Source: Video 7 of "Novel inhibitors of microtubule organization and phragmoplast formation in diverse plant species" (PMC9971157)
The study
The authors screened compounds for effects on cell division in Arabidopsis zygotes, then studied selected ones, including PP2 (a kinase inhibitor in animals), by live imaging and phosphoproteomics in tobacco BY-2 cultured cells.

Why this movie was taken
It tests a phospho-mimic version of the Arabidopsis kinesin PAKRP1, in which nine serines are replaced by aspartate (Asp), without and with PP2. BY-2 cells transiently express mClover-PAKRP1 (Asp) (green fluorescent protein) together with red markers for microtubules (mScarlet-i-TUB8) and chromatin (histone H2B-mCherry), which share one detection channel; magenta in the frames is probably this channel. PP2 was added just before imaging. Two-photon, single z-plane, one image every 5 min; clock in h:min from the start of observation, 00:00 in the first frame and 01:00 in the last. Scale bar 10 µm. One image area is shown, with no treatment label in the two frames seen; the caption covers both conditions, so the file may play them one after the other with the clock restarting, but this and their order are unsure.

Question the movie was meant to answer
Where is PAKRP1 (Asp) during cell division, and does PP2 change its location or the course of division?

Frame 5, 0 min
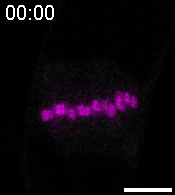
This untreated control cell, a tobacco BY-2 cell, is in metaphase, with its chromosomes held at the spindle equator before the sisters separate. The H2B-labelled chromatin forms a lumpy, slightly tilted band about 20 µm long, spanning much of the cell's width, with no gap that would mark anaphase. Spindle microtubules should extend from both faces of this plate, but the tubulin marker shares the chromatin's channel and gives only a faint haze there, so the spindle cannot be traced.

After chromosome separation, a plant cell normally builds a phragmoplast, two opposed microtubule arrays that guide vesicles to the midline. The vesicles fuse into a cell plate that grows outward to the parental wall. From other work, PAKRP1, a kinesin-12, gathers at the phragmoplast midzone, where microtubule plus ends face each other, and helps keep the two arrays organised (PMC6747500).

Here nine serines are replaced by aspartate, whose negative charge imitates phosphorylation. The experiment asks whether this version can still reach the midzone, and whether PP2 alters its location or the division. PAKRP1 (Asp) is spread evenly through the cytoplasm, with no concentration on the plate or beside it, so most of it is probably soluble at this stage. With no midzone yet built, its targeting there is untested.

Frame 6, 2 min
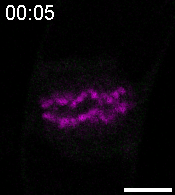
The control cell has entered anaphase: by 5 min on the clock, the single chromatin plate has split into two roughly parallel sets of sister chromatids, about 3–5 µm apart. From other work, this step requires the anaphase-promoting complex to trigger separase, which cuts the cohesin holding sisters together; shortening kinetochore microtubules then pull the sets poleward. The sets are still close and ragged, with faint signal joining them in places, so this is probably early anaphase. That signal could be trailing chromosome arms or interzone microtubules, which share the H2B channel. This cell passed the spindle checkpoint and released its sisters within one 5 min interval.

PAKRP1 (Asp) has formed no line or patch between the sets and remains spread through the cytoplasm. This is not yet evidence of failed targeting, because the phragmoplast midzone normally forms from interzone microtubules later in anaphase.

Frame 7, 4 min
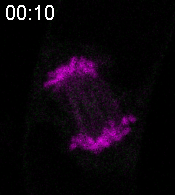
The control cell has moved from early to late anaphase in one 5 min interval, its sister chromatid sets travelling from about 4 to about 15 µm apart, roughly 1 µm/min per set. Kinetochore microtubule shortening probably drives part of this, with spindle elongation adding the rest, though the poles are not visible to separate the two. Each H2B-labelled set has become shorter, thicker and bowed toward its pole, as expected when chromosomes converge there. The sets have also shifted sideways in opposite directions, so the division axis is now oblique to the cell's length, perhaps because the spindle rotated.

A faint, lengthwise-streaked haze now spans the gap, most likely interzone microtubules, the material from which a phragmoplast is built. PAKRP1 (Asp) has begun to collect there as a diffuse cloud, about 1.6 times brighter than the cytoplasm and about twice as bright near the midplane, while the chromatin stays dark for the kinesin. It has not yet formed a line. The phospho-mimic therefore probably binds interzone microtubules broadly before being focused at their plus ends. Chromosome separation shows no sign of stalling.

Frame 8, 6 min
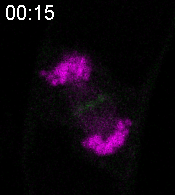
The control cell is entering telophase and starting a phragmoplast, and PAKRP1 (Asp) has now focused at its midzone. Within one 5 min interval, the diffuse interzone cloud of kinesin has sharpened into a line about 7–9 µm long, midway between the chromatin sets and nearly perpendicular to the division axis, with a weaker halo left around it. Hazy tubulin signal flanks the line on both sides and dips slightly along it, as two opposed microtubule arrays would. PAKRP1 (Asp) probably accumulates where their plus ends meet, by walking there or by binding and being retained; from other work, the cross-linker MAP65-3 is needed to retain PAKRP1 at the midzone (PMC6747500).

Nine aspartates do not block this localisation here, although tobacco's own kinesin-12 could assist by pairing with the mutant. Normal efficiency cannot be judged from this cell alone.

Chromosome separation has slowed sharply, adding only about 2 µm. The H2B-labelled sets are thicker and more compact, as expected when chromosomes cluster before nuclei re-form.

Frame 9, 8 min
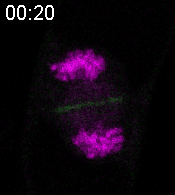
The phragmoplast is now expanding toward the side walls, and PAKRP1 (Asp) spreads with its midzone. The kinesin line has lengthened from about 7–9 to 14–15 µm in 5 min, roughly 0.6–0.7 µm/min at each edge, and now spans the combined width of the two chromatin sets. New microtubules are probably added at the rim, although some lengthening could come from the structure tilting into this single focal plane. The line stays narrow, so the mutant remains confined to the midzone rather than spreading along the arrays. It is patchy and somewhat stronger toward its ends, but the tubulin haze still spans the middle, so central disassembly is not evident.

The chromatin sets have stopped separating, at about 17 µm. They and the midzone have turned together by some 15–20°, bringing the division axis closer to the cell's length. The apparatus therefore probably rotates as one linked unit; in other plant cells, actin and cortical division-site cues help orient it.

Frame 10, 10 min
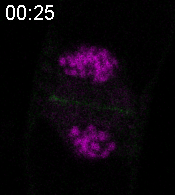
The phragmoplast is still widening, but more slowly, and its centre is probably beginning to clear. The PAKRP1 (Asp) midzone line has grown from about 14 to 17 µm, roughly 0.3 µm/min per edge, leaving a few micrometres to the faint side walls. The kinesin is now weakest in the middle and strongest at one end, and the tubulin haze has thinned between the chromatin sets. Phragmoplasts normally shift from a disk to a ring as central microtubules disassemble behind the growing cell plate. Here bleaching or a focus change could contribute, since H2B signal also dimmed.

The midzone has swung about 20°, nearly square to the side walls, while the axis joining the chromatin sets turned only about 12°. The apparatus is therefore less rigidly linked than I suggested; the phragmoplast may be steered partly from its edges, by actin or cortical division-site cues.

The sets remain about 17 µm apart but look looser and clumpier, probably early decondensation as nuclei re-form.

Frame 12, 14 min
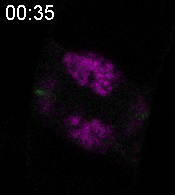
The phragmoplast has become a ring, and its leading edge is now reaching the side walls. In this single plane the ring shows as two patches of PAKRP1 (Asp), each with tubulin haze on both sides, and the space between the nuclei is almost empty. The centre had already cleared by 00:30. This supports the earlier suggestion of central disassembly: bleaching alone would not leave the rim signal intact. The outer edges spread from about 17 to 24 µm, near 0.35 µm/min each, so expansion continued steadily. PAKRP1 (Asp) is lost where microtubules disappear but stays with the new midzone at the rim. The cell plate it presumably leaves behind is unlabelled.

The chromatin sets have moved back toward the division plane, from about 17 to 13 µm apart, mostly after 00:30. Loss of the central arrays may clear the way, with cytoskeletal forces moving the nuclei. Their smoother chromatin suggests continued decondensation. Expansion shows no stall in this control cell.

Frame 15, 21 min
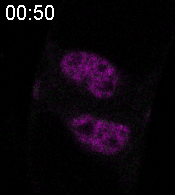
The phragmoplast is finishing its work and coming apart at the side walls. Its outer edges hardly move after 00:35, while the tubulin haze clears from the inside outward, each patch thinning from about 4 to 1 µm and its arrays shortening. The ring therefore ran out of room rather than stalling midway. The cell plate has probably met the parental wall on both sides, although neither plate nor fusion is labelled.

PAKRP1 (Asp) fades with the midzone but keeps company with it to the end: at 00:50 a small spot still marks each remaining sliver of tubulin. Meanwhile the kinesin starts to build up in the daughter nuclei, from about level with the cytoplasm at 00:40 to nearly twice as bright at 00:50. Brighter chromatin in mitosis gave no such signal, so this is not spill-over from H2B. Kinesin released from the midzone, or newly made, is probably imported as the nuclear envelopes re-form.

The daughter nuclei end about 13 µm apart; the smaller one lengthens most, to about 12 µm, matching its sister. H2B signal is more dispersed around rounded dark gaps, probably re-forming nucleoli, as expected for nuclei entering interphase.

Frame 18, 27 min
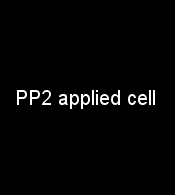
The control cell finishes cytokinesis, and its daughter nuclei rebuild their nucleoli and take up PAKRP1 (Asp). The last phragmoplast remnants at the side walls are barely visible at 00:55, when one faint kinesin spot persists, and are gone by 01:00. The nuclei are by then about twice as bright as the cytoplasm for the kinesin, which avoids the rounded gaps. Unmodified PAKRP1 also collects in daughter nuclei after cytokinesis in the study's companion control movie, so this is not peculiar to the phospho-mimic; it may keep the motor away from interphase microtubules.

The gaps in H2B signal become sharper and grow to about 3 µm, with chromatin around them. This strengthens the nucleolus reading: resumed ribosomal RNA synthesis probably draws in processing proteins and displaces chromatin. The nuclei barely move.

The movie now announces a PP2-treated cell. The control gives a baseline: anaphase by 5 min, kinesin line at the midzone by 15 min, a ring by 30 min, the walls reached at about 35 min and disassembly complete by 60 min. The phospho-mimic therefore permits a full expansion cycle without PP2, although tobacco's own kinesin may contribute. The next cell tests whether PP2 slows expansion or displaces PAKRP1 (Asp).

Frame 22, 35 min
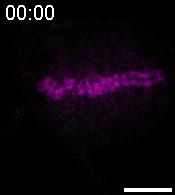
The PP2-treated cell begins at metaphase or just as anaphase starts, close to the stage at which the control began, so the two time courses can be compared roughly from here. Its H2B-labelled chromosomes form a tilted band about 27 µm long, against about 20 µm in the first cell. This may reflect a wider cell or a different cut through the plate. Along roughly the last third, the chromatin runs as two parallel strands 1–2 µm apart, while the rest remains lumpy and unsplit. Sisters there may be starting to separate, but neighbouring chromosomes lying side by side in one focal plane could look the same. Faint haze on both faces is probably spindle tubulin.

PAKRP1 (Asp) has no visible concentration on or beside the chromatin, as expected before a midzone exists. Its diffuse cytoplasmic signal is about half that of the control, so this cell probably expresses less of it, if the two were imaged and displayed alike. PP2 was added just before imaging, so the cell probably reached this stage largely without it. Its passage through anaphase and cytokinesis will be the actual test.

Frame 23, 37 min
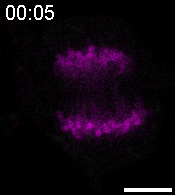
The PP2-treated cell has passed through most of anaphase in one 5 min interval, so PP2 has not blocked chromosome separation here. The H2B-labelled sister sets now lie about 14 µm apart, having moved poleward at roughly 1.3 µm/min each, similar to the control's fastest interval (about 4 to 15 µm). This makes it more likely that the paired strands at 00:00 were sisters already parting, and this cell is running about 5 min ahead of the first by the clock. The sets have shortened to about 16 and 19 µm and curve with their ends trailing, as expected when kinetochores are drawn toward converging spindle poles.

Haze on their inner faces probably combines trailing chromosome arms and interzone microtubules, and thins toward the midplane. PAKRP1 (Asp) shows no line there and little or no enrichment, whereas the control at a similar separation already held a diffuse cloud of kinesin between its sets. PP2 may still be entering the cell, so phragmoplast assembly will be the more telling test.

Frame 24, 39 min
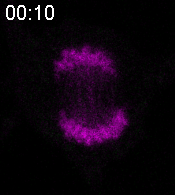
The PP2-treated cell is completing anaphase and filling its interzone with microtubules, but PAKRP1 (Asp) has not yet focused at the midplane. Chromosome separation has slowed sharply, from about 14 to 15–16 µm, much as in the control once it passed 15 µm. The H2B-labelled sets have narrowed to about 13 and 14 µm and bend into thick cups facing each other, with their ends trailing. This is expected when kinetochores converge on focused poles, so PP2 has not visibly disrupted that step.

Faint streaks now run lengthwise between the sets, and the haze crosses the midplane where it had thinned before. These are most likely interzone microtubules, so the raw material for a phragmoplast is present, without a clear division into two arrays.

PAKRP1 (Asp) is slightly brighter throughout the interzone than in the cytoplasm beside it, so some of it has probably begun to bind these microtubules. If this cell really runs 5 min ahead, the control already had a kinesin line at the matching stage. The missing line could be an early sign of PP2 delaying recruitment, but uncertain staging could also explain it.

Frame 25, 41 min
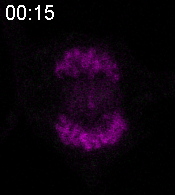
The PP2-treated cell is gathering its interzone microtubules around the midplane, and PAKRP1 (Asp) collects there as a broad, faint patch instead of a narrow line. The haze that ran between the chromatin sets now forms a cloud about 12 µm wide, brightest at the midplane, while the space next to the chromatin, especially the lower set, has darkened. Microtubules are probably being lost near the chromatin and kept or added centrally. A small brighter spot lies on a lengthwise streak already present at 00:10; it could be a microtubule bundle or a bit of lagging chromatin, since the two share a channel.

The kinesin patch is about 4–5 µm deep along the division axis and 11 µm across, roughly twice as bright as the cytoplasm. It resembles the control's diffuse cloud at 00:10, just before the line appeared. PP2 therefore has not kept PAKRP1 (Asp) out of the interzone; what is missing is its focusing. No dark midline divides the tubulin, whereas the control's haze dipped slightly along its kinesin line, so opposed arrays with a defined midzone have probably not formed. A line as strong relative to this cell's weaker expression as the control's should still have been visible.

The chromatin sets remain 16–17 µm apart and look thicker and patchier, probably as telophase begins.

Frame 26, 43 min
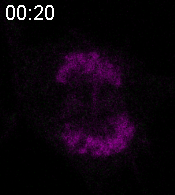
The PP2-treated cell is not consolidating its interzone microtubules into a phragmoplast; the cloud gathered around the midplane is dispersing. Only faint haze remains there, with darker space next to both chromatin sets and no paired arrays. The haze lost about half its excess over the cytoplasm in 5 min while H2B signal dimmed by only about a fifth, so bleaching alone does not explain it, though a focus change could contribute.

A thin streak about 7 µm long now runs from the upper chromatin set past the midplane. It could be a surviving microtubule bundle or a stretched chromosome arm, perhaps related to the earlier spot.

PAKRP1 (Asp) loses most of its broad midplane patch along with the tubulin and never sharpens into a line, whereas the control had a 14–15 µm midzone by 00:20. Without stable opposed arrays, the kinesin may lack a site to occupy, or its failure to focus may help destabilise them; the two fade within the same interval, so their order is unresolved. The chromatin sets stay 16–17 µm apart.

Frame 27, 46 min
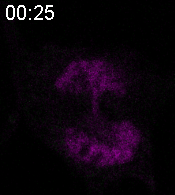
The PP2-treated cell has still not built a phragmoplast, and its interzone is emptying except for one strand and some haze between the strand's tip and the lower chromatin set. The strand, running about 6 µm from the upper chromatin set, has become thicker and more distinct. Bleaching alone would not produce this opposite change, though a focal shift could. The strand might be bundled interzone microtubules or a chromosome bridge. Its continuity with the H2B-labelled set suggests chromatin, but in the study's PP2 movie without a chromatin marker, microtubule streaks also run toward one nucleus as the midzone mass collapses. It could also be a cytoplasmic strand between vacuoles or other organelles that exclude tubulin, since the dark space beside it looks rounded.

PAKRP1 (Asp) marks no midzone, and its earlier patch is almost gone, whereas the control had a 17 µm line at this clock time. A short delay now looks less likely than failed assembly. Low expression could hide a very weak line but not one in proportion to the control's.

The chromatin sets lie about 14–16 µm apart, but the lower one is broader, with dark gaps, probably from early decondensation. Nuclear exit from mitosis may therefore be proceeding without the cytokinetic array.

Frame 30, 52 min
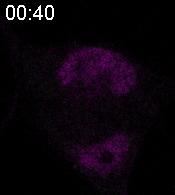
The PP2-treated cell is re-forming its daughter nuclei without a phragmoplast between them. PAKRP1 (Asp) marks neither the midplane nor the side walls, where the control had a ring reaching the wall by 00:35, and only diffuse haze remains in the interzone. A merely slow phragmoplast is now hard to sustain.

H2B signal becomes smoother around rounded gaps, clear in both nuclei by 00:35, with one about 3 µm wide in the lower nucleus at 00:40. These are probably nucleoli, so mitotic exit continues without cytokinesis.

The strand shortens with its upper end attached to the chromatin, then disappears at 00:40. The upper nucleus's gap vanishes in the same frame and the lower nucleus's outline shrinks by about a third, so the focal plane has most likely shifted; the strand's loss need not mean retraction or depolymerisation.

The nuclei drift from about 14 to 17 µm apart, centre to centre, mostly before that shift, whereas the control's moved closer. Without phragmoplast arrays, other cytoskeletal forces or vacuole pressure may push them apart.

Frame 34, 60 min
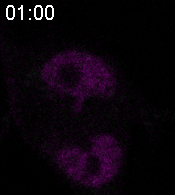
The PP2-treated cell ends the hour with two interphase-like daughter nuclei and no phragmoplast, so it has probably become binucleate, though no membrane or cell-plate marker confirms this. In the upper nucleus, the rounded gap seen until 00:35 is back in view by 00:50 and about 5 µm wide at 01:00, probably an enlarging nucleolus. The lower nucleus widens from about 11 to 14 µm but stays notched; this mostly regains the area it had at 00:35, so returning focus explains it better than swelling. The nuclei lie about 17–19 µm apart throughout.

A tail about 4 µm long emerges from the upper nucleus toward the midplane, faintly at 00:55 and clearly at 01:00. Its return along with the nuclear outlines suggests that the earlier strand simply left the focal plane. Its persistence on an interphase-like nucleus favours chromatin, but microtubules remain possible.

PAKRP1 (Asp) gathered only briefly and diffusely at the midplane and never formed a midzone line, so nine aspartates did not protect division from PP2 in this cell. It is at most slightly enriched in the nuclei, against about twofold in the control. The failure to focus could follow from the missing arrays rather than cause their loss, and one cell per condition cannot establish PP2 as the cause.

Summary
After chromosome separation, plant cells convert interzone microtubules into a phragmoplast, whose opposed arrays normally guide vesicles into a cell plate. The untreated control goes from metaphase at 00:00 to late anaphase by 00:10, when PAKRP1 (Asp) begins to collect diffusely between the chromosomes. It focuses into a line at the phragmoplast midzone at 00:15, and the line reaches about 14–15 µm by 00:20. The centre clears by 00:30, leaving kinesin and microtubules at a rim that reaches the side walls around 00:35. Both then fade together, and the phragmoplast is gone by 01:00, when the daughter nuclei show probable nucleoli and hold about twice as much kinesin signal as the cytoplasm.

The PP2-treated cell starts at metaphase or anaphase onset and separates its chromosomes by 00:05. Interzone microtubules form a cloud around the midplane at 00:15, with a broad, faint patch of PAKRP1 (Asp), but both disperse by 00:20–00:25 without paired arrays or a kinesin line. Nuclear re-formation nevertheless continues. By 01:00 two interphase-like nuclei lie apart with no phragmoplast seen, so the cell is probably binucleate, although neither membrane nor cell plate is labelled.

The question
The movie answers partly. Without PP2, PAKRP1 (Asp) occupies the phragmoplast midzone from 00:15, follows its expanding rim, disappears as it disassembles and then enters the nuclei, so the nine aspartates still permit localisation and a full expansion cycle. With PP2, the kinesin still reaches the interzone but never focuses into a midzone line, and no phragmoplast develops. The clearest contrast is control 00:15–00:35 against PP2 00:15–00:40. Phospho-mimicry therefore did not prevent the defect here. The study's companion movie of PAKRP1 (Ser) shows the same pair of outcomes, a line and ring without PP2 and neither with it, so no rescue is apparent. This cell expresses about half the control's kinesin signal, but a proportionately weaker line would still have shown. Cause remains open: Arabidopsis lacking PAKRP1 and its close relative loses bipolar arrays in microspores, yet somatic cells divide (PMC6747500), so PP2 may also act on other proteins. One cell per condition cannot establish PP2 as the cause or exclude partial rescue.

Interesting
1. The PP2-treated cell gathers interzone microtubules and PAKRP1 (Asp) around the midplane at 00:15, then loses both. PP2 may block their focusing into opposed arrays rather than initial recruitment. Confidence is moderate: the kinesin patch is clear in one frame only, but PP2-treated cells in the unmodified-PAKRP1 movie also build a midzone microtubule mass that collapses. Separate tubulin and chromatin channels, with plus-end and MAP65 markers at 30 s intervals, would test this.

2. The control's daughter nuclei move from about 17 to 13 µm apart after the phragmoplast centre clears, whereas the PP2-treated cell's separate from about 14 to 17–19 µm. The PAKRP1 (Ser) pair behaves alike, about 15 to 10 µm without PP2 and 10 to 12 µm with it. Phragmoplast remodelling may help position nuclei. The distances are fairly sure, but the mechanism is a guess. Tracking more cells in three dimensions while disrupting actin or microtubules after anaphase would test it.

3. A strand leaves the upper nucleus of the PP2-treated cell around 00:20–00:35, and a tail appears there at 00:55–01:00; a focal shift at 00:40 probably hid it in between. It could be chromatin from a segregation error, or bundled microtubules. A DNA stain with a separate tubulin colour would decide, and counting strands across treated and control cells would test a PP2 link.

